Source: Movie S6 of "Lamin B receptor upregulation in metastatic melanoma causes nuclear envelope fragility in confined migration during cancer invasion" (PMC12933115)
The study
The authors squeeze cultured cells to a set height in a PDMS confinement device, mimicking tight tissue spaces, and use live imaging to test what affects the integrity of the nuclear envelope in cancer cells.

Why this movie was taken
It is part of a test of acute cholesterol removal. Cells are human metastatic melanoma 1205Lu. Left panel: vehicle control (2% Tu medium). Right panel: 0.5 mM methyl-β-cyclodextrin (MβCD, labelled MBCD), which rapidly extracts cholesterol from membranes. mCherry-NLS (inverted grayscale, darker means more signal) is a soluble nuclear protein that can leak into the cytosol if the envelope loses compartmentalization. GFP-cGas (green) is a soluble cytosolic protein that binds DNA exposed to the cytoplasm, forming bright foci. Confocal images before and after confinement to 3 µm; the label "Confined" marks confined frames. An arrowhead denotes a cGas focus. The printed clock runs from 0 to 33 min over 34 frames (about 1 min per frame), although the caption states 120 s intervals. Scale bar 10 µm.

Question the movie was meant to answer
How do the nucleus and the two reporters behave under confinement, and does MβCD treatment make any difference?

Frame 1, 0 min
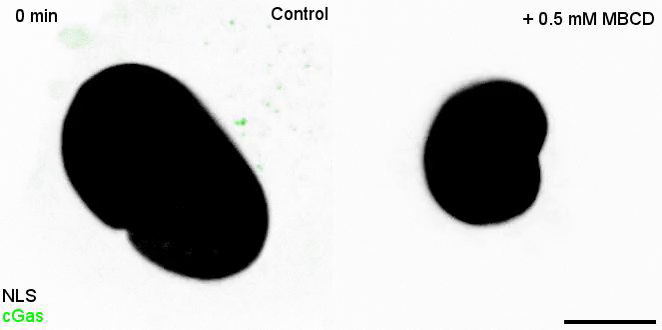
Both melanoma cells are still unconfined, with nuclear envelopes that work as closed barriers: mCherry-NLS fills each nucleus to a sharp edge and is almost absent from the cytosol. Importins keep that gradient up by carrying NLS cargo through nuclear pores, while the double membrane, backed by the lamina, blocks leakage. GFP-cGAS waits outside as a DNA sensor. The control cell has only faint cytoplasmic patches and small puncta, probably vesicles or aggregates, and the treated cell almost no visible signal; neither has a focus at the nuclear rim, so there is no sign of exposed chromatin.

Squeezing to 3 µm should flatten the nucleus, smooth out its membrane reserves and raise envelope tension and internal pressure. In other confined cells, the envelope can then bleb and rupture, letting NLS protein out and cGAS in to bind DNA. MβCD tests whether removing cholesterol, which influences membrane stiffness and resistance to tearing, changes that outcome.

The two nuclei do not start alike. The control is about 27 µm long, the treated one about 16 µm, and each has one indentation, perhaps a fold holding spare envelope. With one cell per condition, size could affect the response as well as cholesterol. The NLS display is saturated, so small nuclear losses would be hidden; cytosolic signal will be the more sensitive readout.

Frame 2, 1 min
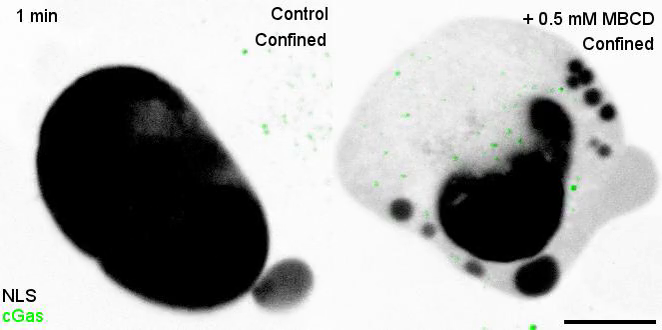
Confinement has cost the MβCD-treated nucleus its compartmentalization by the first confined frame. mCherry-NLS now floods the cytosol, outlining the whole cell and a rounded surface bulge, probably a plasma-membrane bleb. Efflux this fast and extensive points to envelope rupture rather than failing import. The nucleus remains NLS-rich, but its border toward the larger cytoplasmic area is ragged and grades into haze, perhaps marking the leak. A body about 5 µm long and as NLS-rich as the nucleus sits against its edge, probably a herniated lobe or a micronucleus. The smaller NLS-rich spheres near the cell periphery do not by themselves show rupture: a simvastatin-treated cell in this study gains similar spheres on confinement while its cytosol stays almost clear.

The control nucleus has spread by roughly a quarter in projected area, as flattening should make it, and carries a paler, NLS-containing body at one end, probably a bleb where envelope has herniated through weakened lamina. Its cytosol stays nearly clear, so leakage is not evident. Paler patches inside may be locally thinned nucleus or nucleoli.

Neither cell has an arrowheaded cGAS focus. The treated cell's scattered puncta, one brighter beside the nucleus, do not establish DNA binding.

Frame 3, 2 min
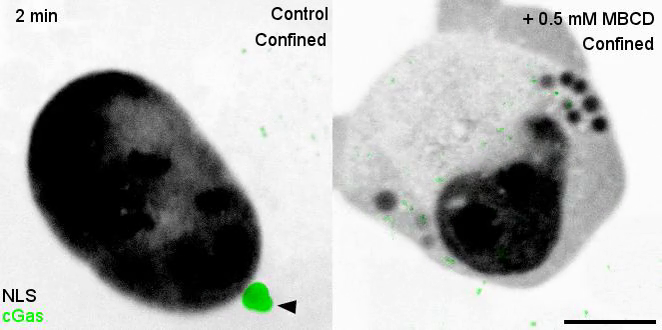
The control nucleus has now ruptured at its bleb. GFP-cGAS fills the small body at the nuclear tip (arrowhead), so chromatin there has become accessible to the cytosolic sensor. Within this one-minute interval the bleb also shrank to about half its length, as expected if a tense, fluid-filled herniation tears and empties. mCherry-NLS has fallen in much of the nucleus, probably by efflux through that tear, although the surrounding cytosol is only slightly darker, perhaps because a large volume dilutes it. The dense patches left behind may be nucleoli retaining NLS protein, which weakens my earlier reading of the pale areas as nucleoli.

The MβCD-treated cell has lost the large NLS-rich body that lay against its nucleus. It probably burst or was drawn back into the nucleus, because its place now has only cytosolic NLS, and it leaves no cGAS focus. In the same minute the cytosol gains NLS as the nucleus starts to pale, so outflow is still under way; the nuclear border is smoother and broad protrusions fill with NLS. Either this cell's openings expose little DNA or it has too little GFP-cGAS to report it; leakage alone shows the barrier has failed.

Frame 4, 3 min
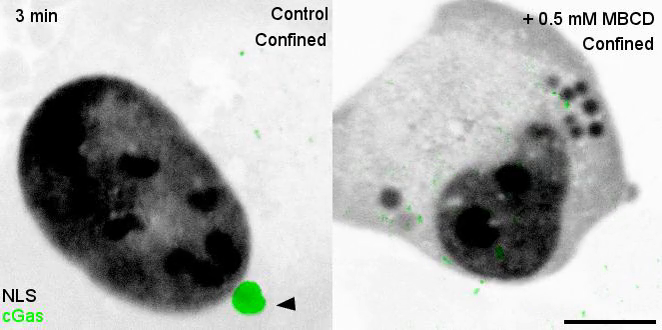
Both nuclei are still draining, so neither envelope has regained its barrier within this minute. In the control, mCherry-NLS has fallen through most of the nucleoplasm, and the densest remaining region has shrunk toward the pole opposite the ruptured bleb. That pattern fits outflow at the bleb end, although uneven nuclear thickness could contribute. The compact bodies left behind now stand out as probable nucleoli, where positively charged NLS tags can bind RNA and leave slowly. GFP-cGAS stays confined to the bleb, which has become rounder and grown by about a quarter in area, so some chromatin or fluid is probably still pushing out. The sensor seems held on the chromatin there rather than spreading through the nucleus.

The MβCD-treated nucleus has paled further, exposing two nucleolus-like bodies, while NLS still fills the cytosol. Its cell edge has spread into a broader, smoother outline with one small new bulge, so the cell surface is also remodelling under compression. A dim cGAS patch overlies this nucleus but is far weaker than the control focus, and could be a cytoplasmic punctum.

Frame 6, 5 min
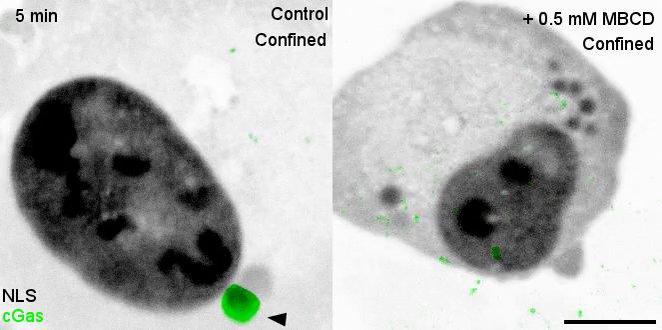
The control nucleus is still losing mCherry-NLS and has put out a second herniation. Its dense region at the far pole has shrunk again, leaving mainly the probable nucleoli strongly marked. Beside the cGAS-filled bleb, a pale NLS-containing body has appeared within the last minute. It is probably new envelope bulging at the same weak site, and its lack of cGAS suggests that it is unruptured or holds little chromatin, although an NLS-filled cell-surface bleb is possible. The cGAS focus has enlarged slightly and now overlaps some NLS signal, hinting that nuclear material still enters this bleb.

The MβCD-treated nucleus has rounded its narrow end into a broad lobe with a smooth border, so the earlier ragged edge may have been incomplete flattening rather than the leak site. A large NLS-filled surface bleb appeared and retracted within about two minutes, and another followed beside the nucleus, implying an active actomyosin cortex. Several NLS-rich spheres have faded, through leakage or a focus shift. Its dim cGAS patch has not grown, so DNA exposure remains unproven.

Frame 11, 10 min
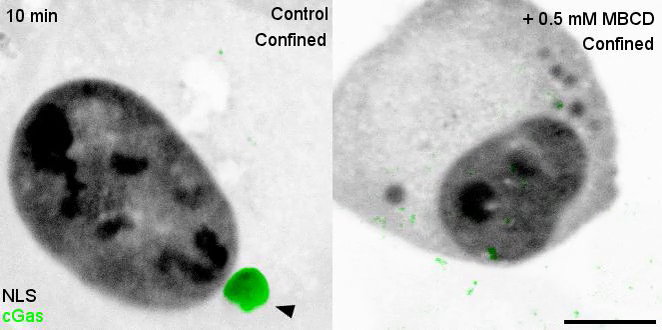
The control envelope has gone through a second cycle of herniation and probable rupture. The pale, NLS-containing bleb beside the cGAS focus swelled for about two more minutes, then vanished between 7 and 8 min. Slow filling followed by sudden loss fits a sealed bleb bursting, though rapid retraction is possible. While it inflated, nuclear mCherry-NLS stopped falling and NLS built up in the base of the cGAS-filled bleb, suggesting at least partial resealing of the first opening; in other cells ESCRT-III reaches ruptures within about 2 min, although recovery takes minutes to hours (PMC13618999). At the collapse that NLS cleared, and the nucleus then lost about a sixth of its signal by 10 min. The cGAS body meanwhile swelled and regained NLS, so nucleoplasm is probably refilling it; further extruded chromatin could contribute.

The MβCD-treated nucleus has nearly stopped draining: after its steep early fall, its NLS drops only about 3% and stays well above the cytosol. Its tear has probably resealed in part, or import now balances the leak. It has broadened slightly at its once narrow end. One nucleolus-like body has faded much more than the other, through slow release or a focus shift. The surface bleb retracted, and a smaller protrusion appeared later. The dim cGAS patch keeps its spacing from specks outside the cell while the nuclear edge shifts relative to it, so it is probably debris on the substrate rather than DNA-bound sensor.

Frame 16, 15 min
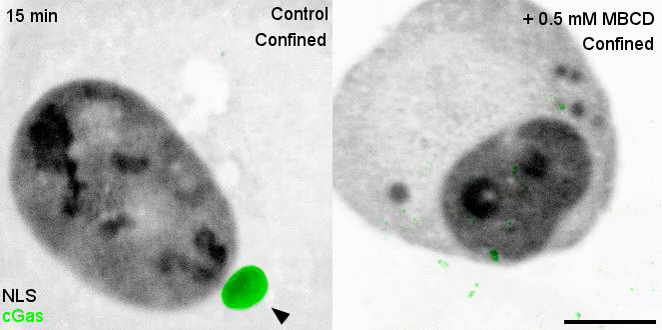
The control bleb has filled and vented again while the nucleus keeps leaking. The cGAS-coated body swelled to about 20 µm² at 11 min with NLS inside it. Within the next minute that NLS cleared, and the body shrank by a fifth into a lobed shape. This repeats the filling and sudden loss seen at 7–8 min on a smaller scale, so the weak site has probably torn or reopened again. By 14 min the body had swollen back, regained NLS and smoothed into an oval, as a refilling bleb would. Nuclear mCherry-NLS fell by about a fifth over these five minutes, in nucleoplasm, far pole and probable nucleoli alike, so even nucleolus-bound NLS is coming off and escaping. Photobleaching explains little of this, because the treated nucleus stayed level.

The MβCD-treated nucleus holds its shape and its NLS level steady, so exchange with the filled cytosol is close to balance, or the opening has at least partly resealed. Its fainter nucleolus-like body has darkened again, so the earlier fading was more likely a focus or shape change than slow release. Small edge protrusions still come and go, and the cGAS patch remains weak and does not grow.

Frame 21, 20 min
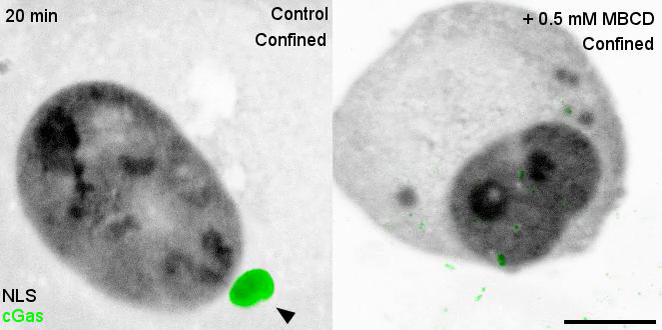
The control bleb has inflated and emptied once more. From 15 to 19 min nucleoplasmic mCherry-NLS holds almost level, the cGAS-coated body stays near 19 µm² with NLS inside it, and a faint NLS-containing bulge develops beside it. Between 19 and 20 min the bulge vanishes, the NLS overlap largely clears and the body shrinks by nearly a fifth, keeping a dent. A bleb that seals, fills under pressure and tears again fits this sequence better than gradual compaction of chromatin, although rapid retraction is possible. The cGAS coat survives, so DNA exposure can stay marked even if the barrier recovers between tears. The mid-nuclear dense bodies fade meanwhile, probably as bound NLS redistributes into the nucleoplasm.

The MβCD-treated nucleus is unchanged: its nucleoplasm and smaller nucleolus-like body keep the same NLS level as five minutes earlier. The cytosol looks slightly paler, but the area outside the cell pales as much, so this gives no evidence of renewed import. The steady nucleus-to-cytosol difference still requires either a largely resealed envelope or import that balances the leak. The dim cGAS patch stays fixed relative to specks outside the cell, and no focus forms.

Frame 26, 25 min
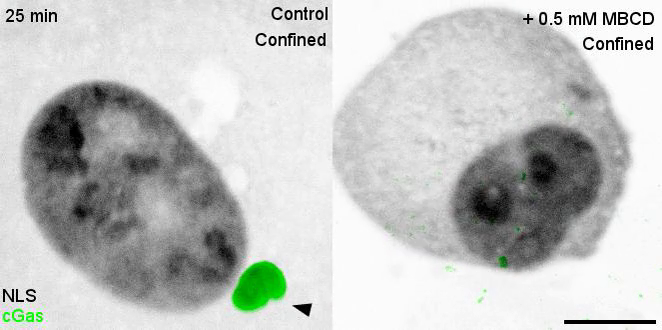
The control cell's bleb is refilling after its last collapse. The cGAS-coated body grows from about 16 to 24 µm², mostly by 22–23 min, takes on a larger, notched, two-lobed shape and regains some mCherry-NLS, so nucleoplasm is probably flowing into it; more extruded chromatin could add to the growth. Nuclear NLS dips until 23 min, then edges up in the nucleoplasm and several dense bodies. The treated nucleus does not rise over these minutes, so the small gain fits importins working behind a partly resealed envelope, though a focus change could contribute. No separate NLS-filled bleb appears. In the nucleus, the chain of dense bodies below the far pole thins and breaks up from about 23 min, probably as bound NLS redistributes or these structures shift in focus.

The MβCD-treated nucleus stays nearly level, with a drift down of about 2% that bleaching could explain. One NLS-rich sphere in its cytosol vanishes within a minute, and another beside the nucleus fades over several minutes. They may have ruptured or left focus, but neither acquires a cGAS focus.

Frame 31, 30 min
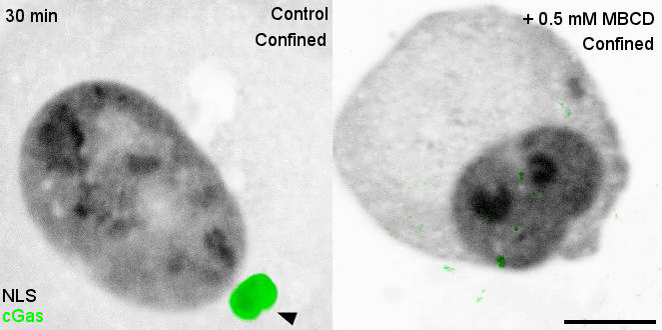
The control cell's bleb has vented again, and the nucleus has resumed draining. Its cGAS-coated body stays large and notched until 27 min, with mCherry-NLS inside it, while nuclear NLS edges up, as expected behind a resealed envelope. Between 27 and 28 min the NLS overlap clears, and the body contracts to a smaller oval by 29 min. The nucleoplasm and dense bodies then lose about a sixth of their NLS within three minutes, the fastest loss since about 15 min, while the treated nucleus loses only about 2%. A reopened tear therefore fits better than bleaching; recoil or turning of the chromatin could add to the contraction. Two small NLS-poor spots appear inside the nucleus near its side edge from about 27–28 min and persist; they may be envelope infoldings or vacuoles, and neither attracts cGAS.

The MβCD-treated cell changes little: small edge bulges still come and go, its cytosol remains NLS-filled, and no cGAS focus develops. Its nucleus keeps its NLS excess over the cytosol, so no further leakage shows, and DNA exposure remains undetected.

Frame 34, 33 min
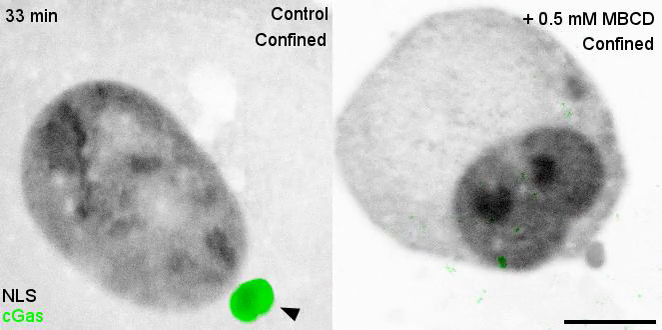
The control nucleus goes on draining after its latest venting, with no new herniation. Between 30 and 32 min mCherry-NLS drops by about another seventh, in much the same proportion in nucleoplasm and dense bodies, then levels off to 33 min. The treated nucleus loses only about 4%, so bleaching is a minor part. The exposed chromatin keeps its cGAS coat and shrinks slightly without refilling with NLS, which suggests that the opening has not resealed as it seemed to before. By 33 min a thin strand links the far-pole body to the small dense body below it, perhaps rearranged nucleolar material or a focus shift.

The MβCD-treated cell still has an active surface: its edge bulge flattens by 32 min, then a small, round NLS-filled bleb appears within a minute, probably pushed out by cytoplasmic pressure. Nuclear and cytosolic NLS hold nearly steady, with no cGAS focus.

Both envelopes thus failed. The MβCD-treated nucleus leaked earlier and more visibly but then held its NLS level, whereas the control nucleus kept losing NLS in repeated bouts and alone showed DNA exposure. Single cells with different nuclear sizes and sensor levels cannot establish a cholesterol effect.

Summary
The nuclear envelope keeps two compartments apart: importins concentrate mCherry-NLS inside, while GFP-cGAS waits outside for exposed DNA. Before confinement (0 min), both nuclei held NLS behind sharp borders. By the first confined frame (1 min), the MβCD-treated cell's cytosol was filled with NLS, so its barrier had already failed. A large NLS-rich body beside that nucleus disappeared by 2 min without leaving a cGAS focus. The control nucleus first pushed out an NLS-containing bleb, which partly collapsed and filled with cGAS at 2 min, marking rupture with accessible chromatin. A second control bleb grew from 5 min and vanished between 7 and 8 min, probably by bursting. The cGAS-coated body then repeatedly swelled with NLS and lost it within a minute, at 11–12, 19–20 and 27–28 min. Nuclear NLS fell quickly at first and again after 7 min and 27 min, but paused at 5–7, 15–20 and 23–27 min. The treated nucleus paled steeply to about 5 min, then kept a nearly steady NLS level above that of its cytosol. It never gained a convincing cGAS focus, while its cell surface kept forming and retracting protrusions.

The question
The movie answers this partly. Confinement is followed by loss of compartmentalization in both cells, but in different forms. The control cell shows a localized bleb rupture, lasting cGAS binding and stepwise nuclear NLS loss (2, 8, 12, 20, 28 and 33 min). The MβCD-treated cell shows early, obvious cytosolic NLS without a clear cGAS focus (1, 3 and 33 min), then a steady state that implies partial resealing or import matching the leak. MβCD therefore did not prevent leakage here, though it coincided with no detected DNA exposure. Related melanoma work links LBR's sterol-synthesis domain to more rupture (PMC13618999), so cholesterol removal might be expected to protect; the missing focus fits that, the early leak does not. One cell per condition, unequal nuclear size, unknown cGAS levels and saturated initial NLS prevent attributing these differences to cholesterol removal.

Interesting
1. The control rupture site seems to open and partly reseal repeatedly. NLS-containing swelling is followed by sudden loss at 7–8, 11–12, 19–20 and 27–28 min. I am fairly sure of the repeated filling and emptying, less sure that each is a new tear. In other cells, nuclear blebs are persistent sites of multiple ruptures (PMC13761373). Imaging every few seconds with an ESCRT-III marker (CHMP4B) and a membrane marker would test this.

2. The treated cell leaks NLS without cGAS accumulation. Its tear may be too small to expose chromatin, or it may have too little sensor. Faint cytosolic cGAS alone is not proof of too little, since the control's was also faint before its focus formed, and a confined RWPE-1 cell in this study has NLS throughout its cytosol, plainly visible cGAS and no marked focus. The mismatch is clear; its cause is not. Matched cGAS expression, a second DNA-binding rupture reporter such as BAF, and deliberate laser rupture as a positive control would separate these.

3. NLS stays longest in nucleolus-like bodies and at the control pole opposite the rupture. Binding to RNA could slow its escape, though nuclear thickness may contribute. Similar NLS-dense bodies are present in intact nuclei elsewhere in this study, so they are normal structures rather than products of leakage. I am fairly sure of the retention, less so of the identity. A nucleolar marker, FRAP and an untagged nuclear-sized fluorescent protein would test this.

